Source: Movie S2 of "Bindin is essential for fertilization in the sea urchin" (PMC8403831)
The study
Bindin is a protein of the sperm acrosome, long proposed to act in sperm-egg interaction. The authors injected Cas9 mRNA and guide RNAs against the bindin gene into freshly fertilized eggs of Hemicentrotus pulcherrimus, raised them to adults, and tested their gametes.

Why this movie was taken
It is one of four movies (S1-S4) accompanying the tests in which wild-type eggs were mixed with wild-type or bindin-knockout sperm and viewed after about 30 min or about 2.5 h. The file has no descriptive caption or labels. From the file order and the frames, it is most likely the wild-type sperm control at the later time (about 2.5 h), but this is inferred. Single panel, apparently transmitted light through a microscope, with no fluorescent marker described. Frame interval, playback speed and scale are not given; there are 302 frames. The paper uses the fertilization envelope around the egg as its sign of sperm-egg fusion.

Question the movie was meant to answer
What is the state of the eggs after this incubation with sperm, and what do any sperm in view do around them?

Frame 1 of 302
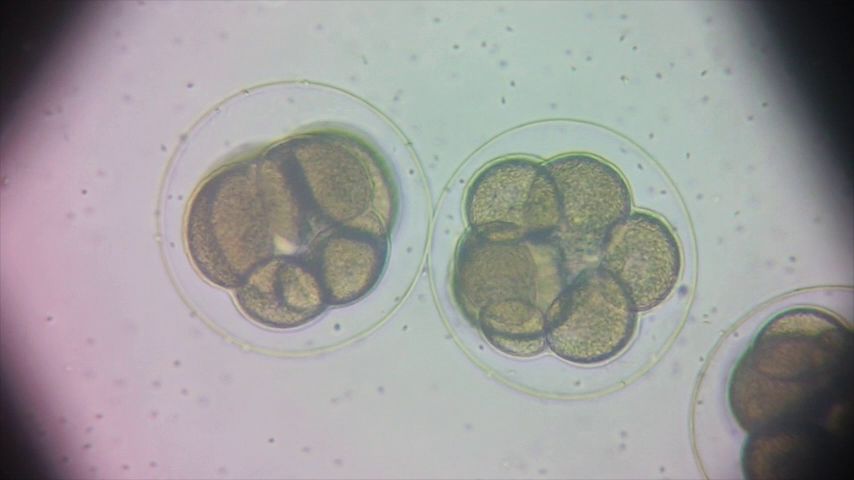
These eggs have been fertilized and are now cleaving embryos. Each of the two fully visible embryos is divided into several large, yolk-granular blastomeres, about eight where overlapping cells can be counted, and the third, partly out of view, is also divided.

In sea urchins generally, a sperm reaching the egg jelly undergoes the acrosome reaction, which exposes Bindin on its tip. Bindin is proposed to attach the sperm to the egg's vitelline layer and to help the membranes fuse. Fusion triggers a calcium wave and cortical granule exocytosis; the released contents lift and harden the vitelline layer into a fertilization envelope, which keeps later sperm out. The study asks whether sperm lacking Bindin can still reach this point. This is probably the wild-type control, although the file does not say so.

Each embryo here sits inside a round, fully raised envelope, with a clear perivitelline space between it and the cells. A thin transparent border following the blastomeres is probably the hyaline layer, which holds them together. The bright areas near the embryo centres lie where blastomeres meet or overlap and could be gaps that contribute to the future blastocoel. Small dark specks in the surrounding seawater, a few at the envelopes, are probably leftover sperm; one still frame cannot show whether they swim.

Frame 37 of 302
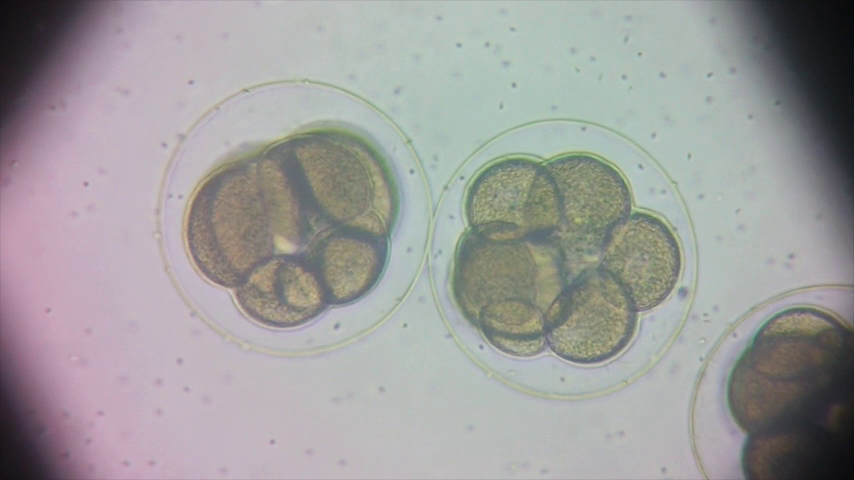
Some of the sperm are actively swimming, and several are circling at the envelopes. Around the middle embryo one sperm makes a complete clockwise loop in about 30 frames, in projection between blastomere and envelope, and others do the same on its opposite side and at the partly visible embryo. The fastest cover about half their own length per frame. The loops are narrow and lie along the rim, as a round path on a curved envelope would look when seen nearly edge-on. Sea urchin and other marine sperm swim in helices that collapse into circles when they meet a surface (PMC7093112), so these sperm are probably held at the envelope by such surface swimming. Others cross the open water.

Most specks, however, keep nearly the same arrangement with slight drift, so they are probably spent or immotile sperm, perhaps mixed with debris. No swimmer is seen to reach a blastomere, although depth cannot be judged, so the hardened envelope appears to be excluding motile sperm.

The embryos did not visibly advance: no blastomere forms a new furrow or changes its neighbours. Early sea urchin cleavages generally come tens of minutes apart, so this stretch probably covers only a small part of one cell cycle.

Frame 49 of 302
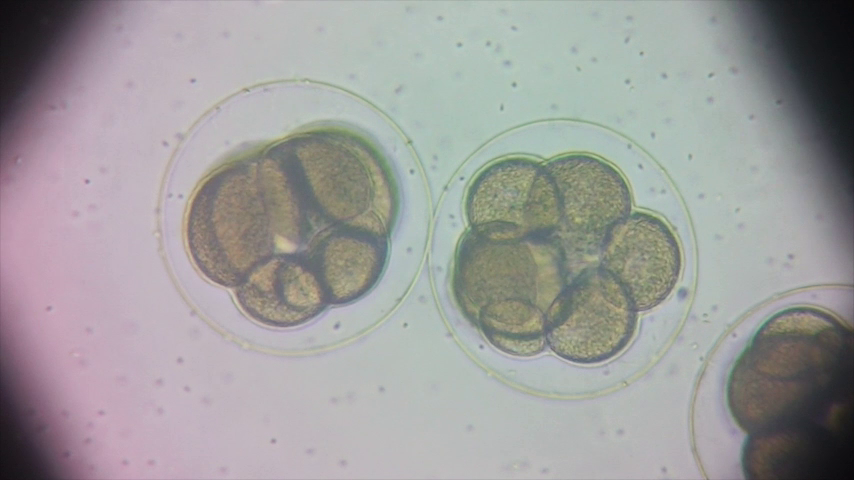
Sperm keep circling at the envelopes while the embryos hold the same cleavage stage. On the side of the middle embryo nearer the partly visible one's envelope, one swims along the inner arm of its loop, between envelope and blastomere in projection, for several body lengths. Another runs along the middle embryo's envelope where it faces the neighbouring full embryo. At the partly visible embryo, a sperm that had been gliding one way along the envelope has turned and is coming back. Turning back near the same place each time is what a circular path held against a curved surface would give, and passive drift would not reverse like this.

Other probable sperm do stay put. Two lie, in projection, between the middle embryo's envelope and its blastomeres throughout, and could be above or below the envelope, so they are not evidence of entry. No swimmer pushes through to a cell. No blastomere starts a furrow, rounds up or shifts against its neighbours, so this interval is probably still a brief slice of one cell cycle; the raised envelopes record fertilization that happened earlier.

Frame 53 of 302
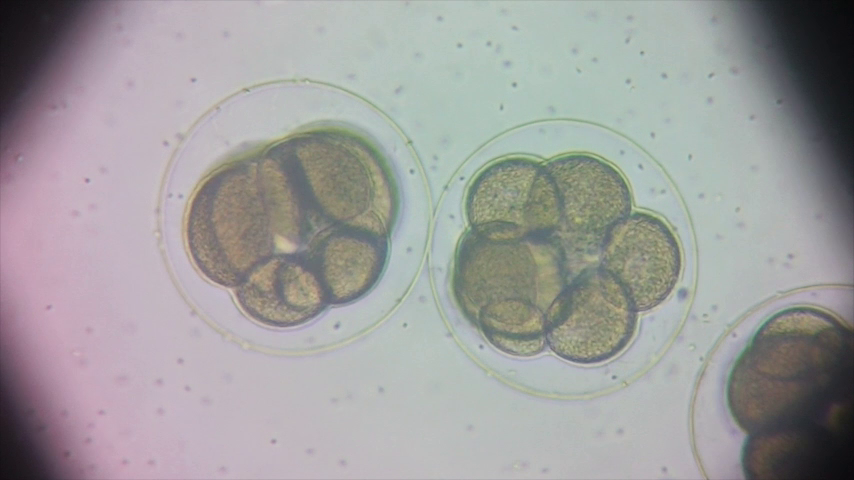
A swimming sperm passes along its loop at the middle embryo's envelope. In projection over the perivitelline space, it advances by a little more than its own length in four frames. Its outline alternates between a compact dark spot and a thinner streak, as would happen when a sperm turns or changes depth while it beats its flagellum, although the streak is too close to the resolution to be called a tail. A second, fainter body lies close behind it. Because other sperm in the nearby water stay still, bulk flow cannot be carrying this one.

Swimmers on the same embryo's other sides also move on. None heads straight for a blastomere, and whether they travel on the outer face of the envelope or beneath it cannot be decided, because their depth is not resolved. The population is therefore mixed, with a motile minority among many resting cells.

The embryos show no furrowing, rounding or change of contacts. Over only four frames, this says little about the cell cycle beneath.

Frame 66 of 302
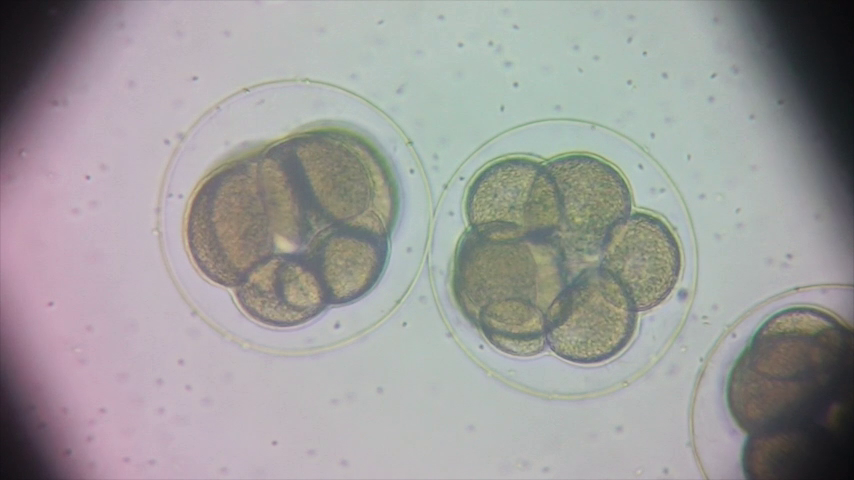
Sperm continue to circle at the envelopes. Over the middle embryo's perivitelline space one sweeps several body lengths along the side nearest the blastomeres, and another crosses the opposite side of the same embryo in the returning direction. A third runs along the envelope of the embryo farthest from the partly visible one, and a free swimmer curves through the open water away from the embryos. Their steady speed and curved paths fit flagellar swimming, which Brownian motion could not produce.

Most other probable sperm make only small, unequal shifts, which fits jiggling of immotile cells. None of the swimmers is seen to reach a blastomere, whose outlines and contacts do not change.

A larger, blurred round body stays beside the middle embryo's outer blastomere. Sea urchin eggs finish meiosis before spawning and usually lose their polar bodies, so a retained polar body is unlikely. It is more probably a cell fragment or a particle at another depth, and nothing shows it to be a sperm that crossed the envelope.

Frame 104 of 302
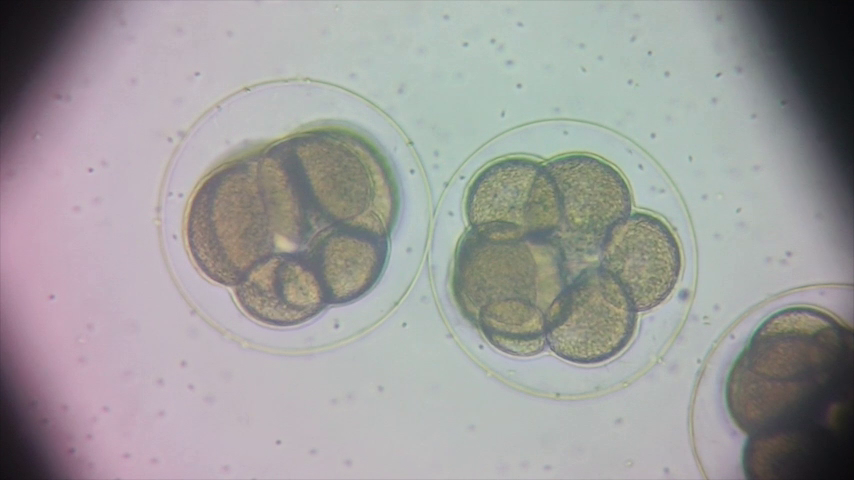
Two kinds of motion separate the sperm. The motile ones keep circling: at the middle embryo one completes about a loop in 30 frames, clockwise, with a second sperm sharing the same stretch of envelope part of the time. A slower one on the side facing the neighbouring full embryo takes a little over 40 frames for its circuit. Another circles at the partly visible embryo. The same rotation at separate places suggests a property of the sperm, whose flagellar beat has a handedness, and local eddies would not be expected to share it.

The other sperm creep. Several in the open water above and below the embryos shift the same way by roughly a body length or less, while many beside or between the embryos hardly move. The embryos themselves barely move, so weak flow probably carries the freer sperm, and the still ones may be settled, stuck or in slower water.

The round body beside the middle embryo's outer blastomere keeps its place, with its depth unsettled. The blastomeres keep their outlines and contacts, no furrow opens, and the envelopes stay intact.

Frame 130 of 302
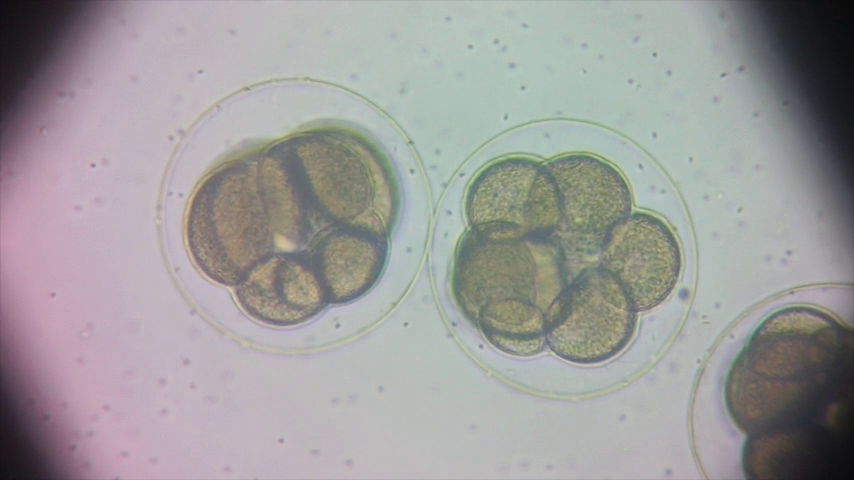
Sperm go on swimming in circuits at the envelopes. At the embryo farthest from the partly visible one, a sperm overlying the perivitelline space travels about four body lengths along the blastomere's border and begins to turn out toward the envelope. It follows the border without stopping on it, so the track looks like one arm of a loop, and a direct approach to the cell would look different. On the middle embryo, the faster loop and the slower one on the side facing its full neighbour both continue clockwise.

The freer immotile sperm, or sperm-sized particles, keep creeping in the same direction as before, by about a body length or less above and below the embryos. Those between the middle and partly visible embryos hold almost the same pattern. A persistent shared direction strengthens the case for weak flow. The round body beside the outer blastomere stays beside it.

No swimmer is seen to pass through an envelope or bind a cell. The embryos remain between visible divisions, so this stretch shows the outcome of earlier fertilization and does not test Bindin's action.

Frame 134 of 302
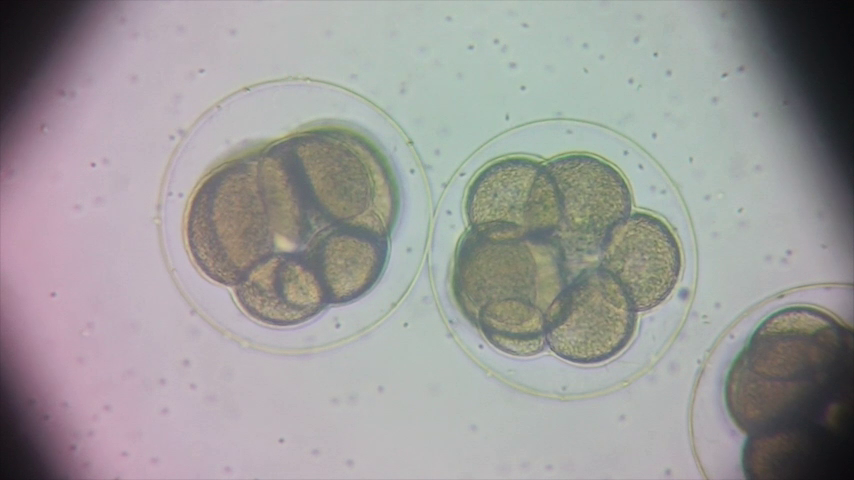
A circling sperm reaches the outer turn of its path at the embryo farthest from the partly visible one. It has just come along the blastomere's border, and now swings away from the cell until it lies on the envelope line, where it shows only as a thin mark. The compact dark speck and the small mark are the same sperm. Its contrast drops as it meets the steep edge of the envelope, so the fading is neither entry nor fusion: the sperm is moving away from the blastomere.

Two specks nearby, also overlying the perivitelline space, stay put, so bulk flow or a general focus change is unlikely. Swimmers at the middle embryo's envelope also move along by a body length or more in these few frames, while most sperm in the water rest.

The embryos remain between visible divisions, with no furrow opening and no blastomere changing its contacts, as expected for such a brief interval.

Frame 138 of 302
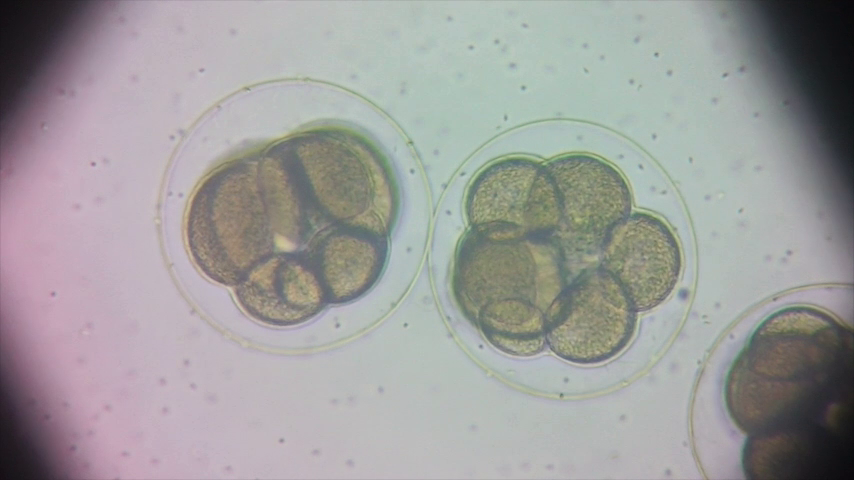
The motile sperm keep swimming while the rest hold their places. The sperm that turned outward at the embryo farthest from the partly visible one now lies on the envelope line and moves along it. At the middle embryo, several sperm advance along the envelope by a body length or more. In the open water between the middle embryo and the dim edge of the field, a small body shifts by about its own length or slightly more while its neighbours stay still. In this company it is probably another swimming sperm, although so short a path cannot exclude jiggling.

Most other probable sperm do not move, including the pairs overlying the middle embryo's perivitelline space. The slow drift seen earlier is too slight to detect over this interval. No sperm is seen to cross an envelope or stop on a blastomere.

No blastomere starts a furrow or changes its contacts. Four frames are too few to say anything about the cell cycle beneath the yolk.

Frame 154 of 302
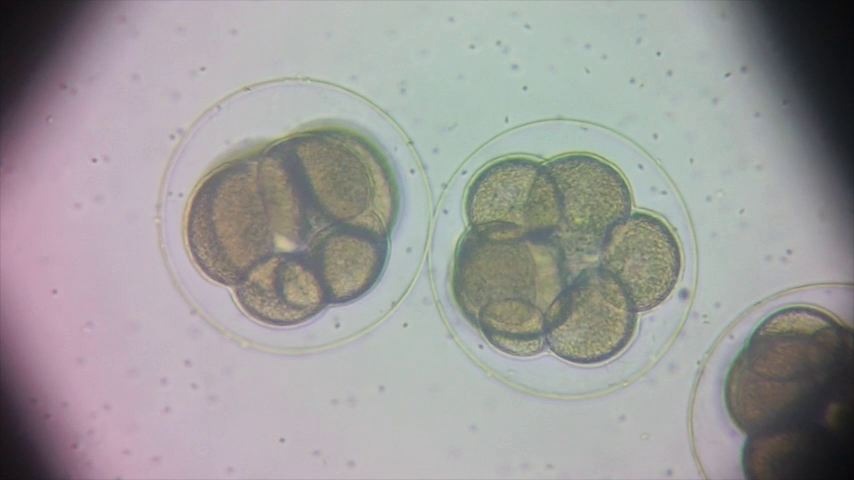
Sperm are swimming along the envelopes and through the water. A refractile body at the middle embryo's envelope, facing the open water, slides along it for about two body lengths. It bulges on the outer side of the envelope line, so this sperm, at least, swims on the outer face. At the embryo farthest from the partly visible one, the circling sperm moves back along the envelope line as a small, low-contrast mark. Near where the two full embryos touch, a slender body crosses the open water with a thin trailing line that is probably its flagellum.

A sperm that follows the outside of the envelope without stopping shows the hardened coat acting as a barrier and a guiding surface at once. Most other probable sperm hold their pattern, including those overlying the middle embryo's perivitelline space, and the round body stays beside the outer blastomere.

No blastomere starts a furrow, rounds up or changes its contacts. Any spindle or nuclear changes are still hidden by the yolk.

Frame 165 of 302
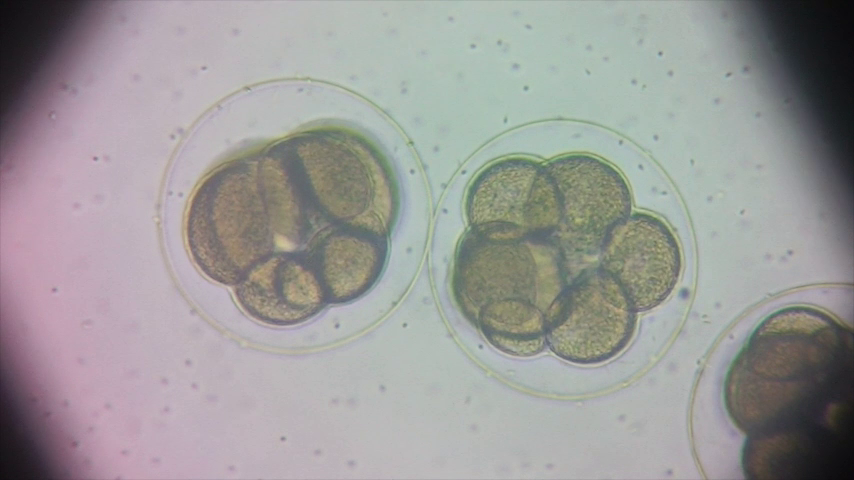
The embryos show no new step of cleavage: no furrow opens, and the blastomeres keep their outlines and contacts inside raised envelopes. A stage of about eight cells is broadly what sea urchin embryos reach a few hours after fertilization at usual culture temperatures, so it fits the inferred 2.5 h time point better than 30 min. The small rounded outlines within some blastomeres are probably overlapping cells seen in projection and are not evidence of micromeres, which normally form at the next division.

Sperm still swim around them. One sweeps quickly across the edge of the embryo farthest from the partly visible one, covering close to its own length in each frame, without stopping. In the water near where the two full embryos touch, a slender sperm curves back toward the envelopes, and another swims away from the middle embryo through open water. The pair overlying the far embryo's perivitelline space stays put, and most specks in the water only creep or rest. No swimmer is seen to pass an envelope.

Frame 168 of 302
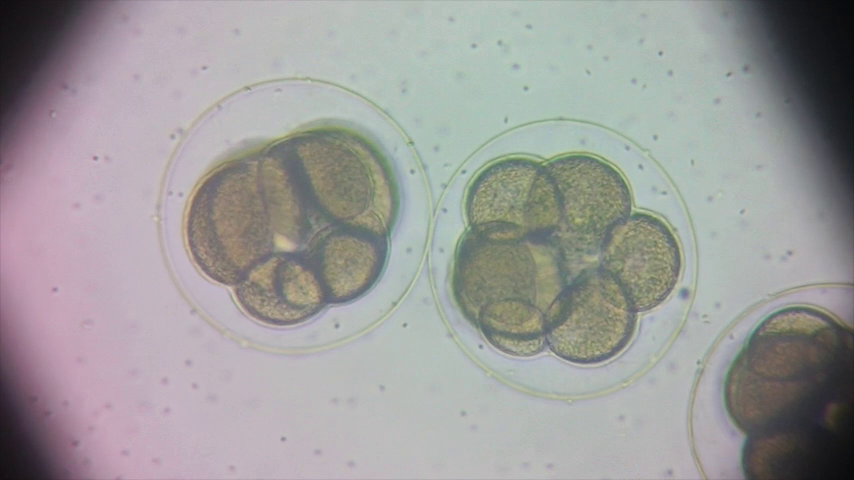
A free sperm swims about two body lengths through the open water beside the middle embryo in only three frames, heading away from it. Another small speck overlying that embryo's perivitelline space, near the envelope, shifts by about its own length while its neighbours stay put. It lies on a stretch where sperm have been circling, so it is probably one of them partway round its loop. Its depth is unknown, so the step is not evidence of entry through the envelope. The other probable sperm nearly all hold their places, including those beside the outermost blastomere and the larger round body next to it.

The embryos remain between visible divisions: no furrow opens and no blastomere changes its contacts, as expected over three frames. The middle embryo's outermost blastomere has a faint paler patch among its yolk granules. It could be a nucleus or spindle region, which tends to exclude yolk, but it does not change and its edge is too indistinct to stage the cell cycle.

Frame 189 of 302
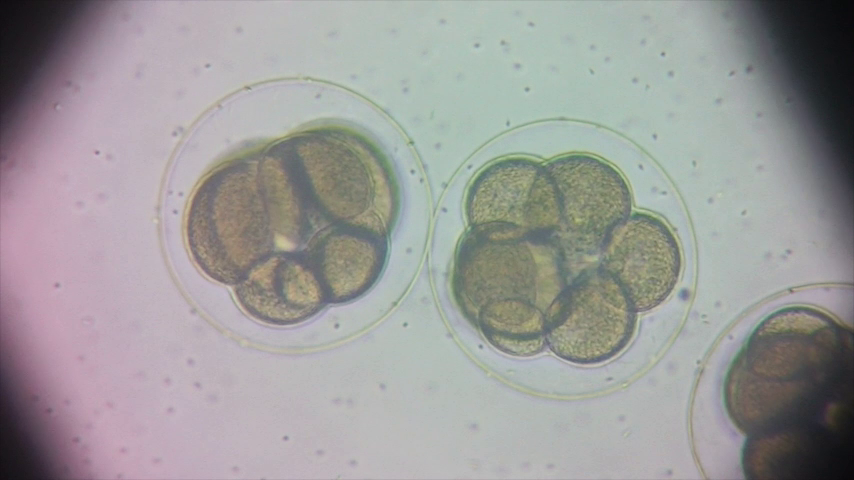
Circling sperm account for the changes at the envelopes. The refractile body that had been sliding along the outside of the middle embryo's envelope moves on and loses contrast. At the partly visible embryo, a sperm that follows the envelope turns at the end of its path and shows as a dark speck on the line. On the middle embryo, the side facing its full neighbour carries a sperm round a complete clockwise circuit that began shortly before. A sperm also comes back into view over the perivitelline space of the far embryo, beside the still pair. It is probably the one that went round there before, as it rejoins the same path.

In the water near where the two full embryos touch, two slender sperm cross one another's paths, one with a thin trailing line. They come close to the envelopes but are not seen to stick or pass through. Elsewhere, a few free particles creep in a shared direction, consistent with weak flow, and most others stay put.

No furrow opens, and the faint paler patch in the outermost blastomere gives no reading of mitosis.

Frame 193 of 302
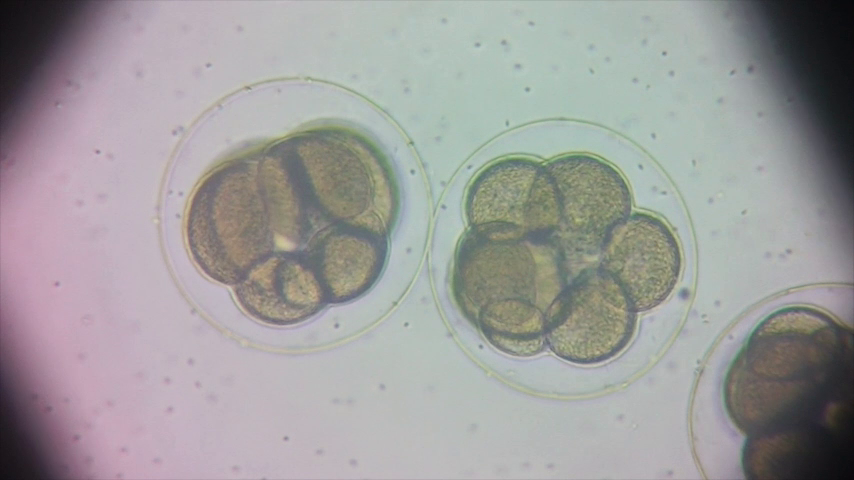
A sperm circling at the embryo farthest from the partly visible one swims in toward the border of the blastomere. It is the loose one of three overlying the perivitelline space, and over successive frames it advances by about its own length while the two beside it hold their places. It has passed along this border before, so the move is probably the inward arm of a repeated circuit and says nothing of a new attraction to the cell. Fluid flow should have moved all three if they lie at the same depth, and the steady direction fits flagellar swimming better than jiggling. The sperm could lie above or below the envelope, so the approach does not show entry.

Other sperm keep moving at the middle and partly visible embryos' envelopes, while most in the nearby seawater keep their pattern.

The embryos remain between visible divisions: no furrow opens and no blastomere changes its contacts, as expected over so few frames.

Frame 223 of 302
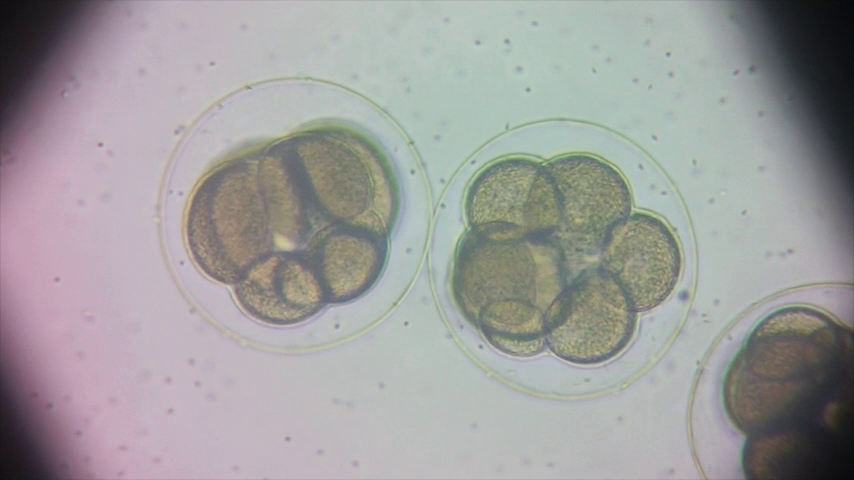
The circling sperm trace long arcs. At the embryo farthest from the partly visible one, the loose sperm follows the blastomere's border for about six body lengths, keeping close to it, then leaves it and heads outward. It rode past the cell without binding, and, if it is on the envelope's surface, it only passes over the border in projection. The dark speck on the partly visible embryo's envelope also moves: it swims several body lengths along the line and begins to return. On the middle embryo, one sperm completes its loop on the side toward the open water in about 30 frames, and another goes most of the way round on the side facing its full neighbour. A free sperm makes a fast run through the open water.

Many probable sperm remain immobile. The small group between the middle and partly visible embryos keeps its arrangement, and a few loose particles shift with continued weak drift. No sperm is seen crossing an envelope.

No furrow opens, no blastomere rounds up or changes its contacts, and the paler patch is unchanged, so the cell cycle still cannot be staged.

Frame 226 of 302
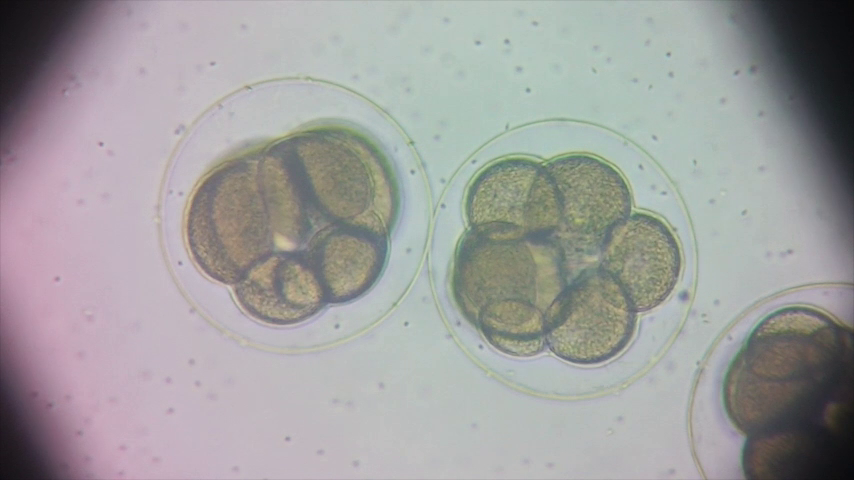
The sperm circling at the embryo farthest from the partly visible one is at the end of its run along the blastomere's border and starts to turn toward the envelope. It moves by less than its own length in these three frames and looks dark and sharp, while the close pair nearby stays put. This is the same place at which a sperm turned outward on an earlier circuit, so the small shift is probably the bend of a repeated circular path. Its course now points away from the blastomere, so it is not a directed approach. Whether it lies on the outer face of the envelope or beneath it is still unknown.

Other sperm at the middle embryo's envelope also move along, while the resting sperm in the surrounding water hold their places. The embryos remain between visible divisions: no furrow opens and the blastomeres keep their contacts inside raised envelopes, as expected over three frames.

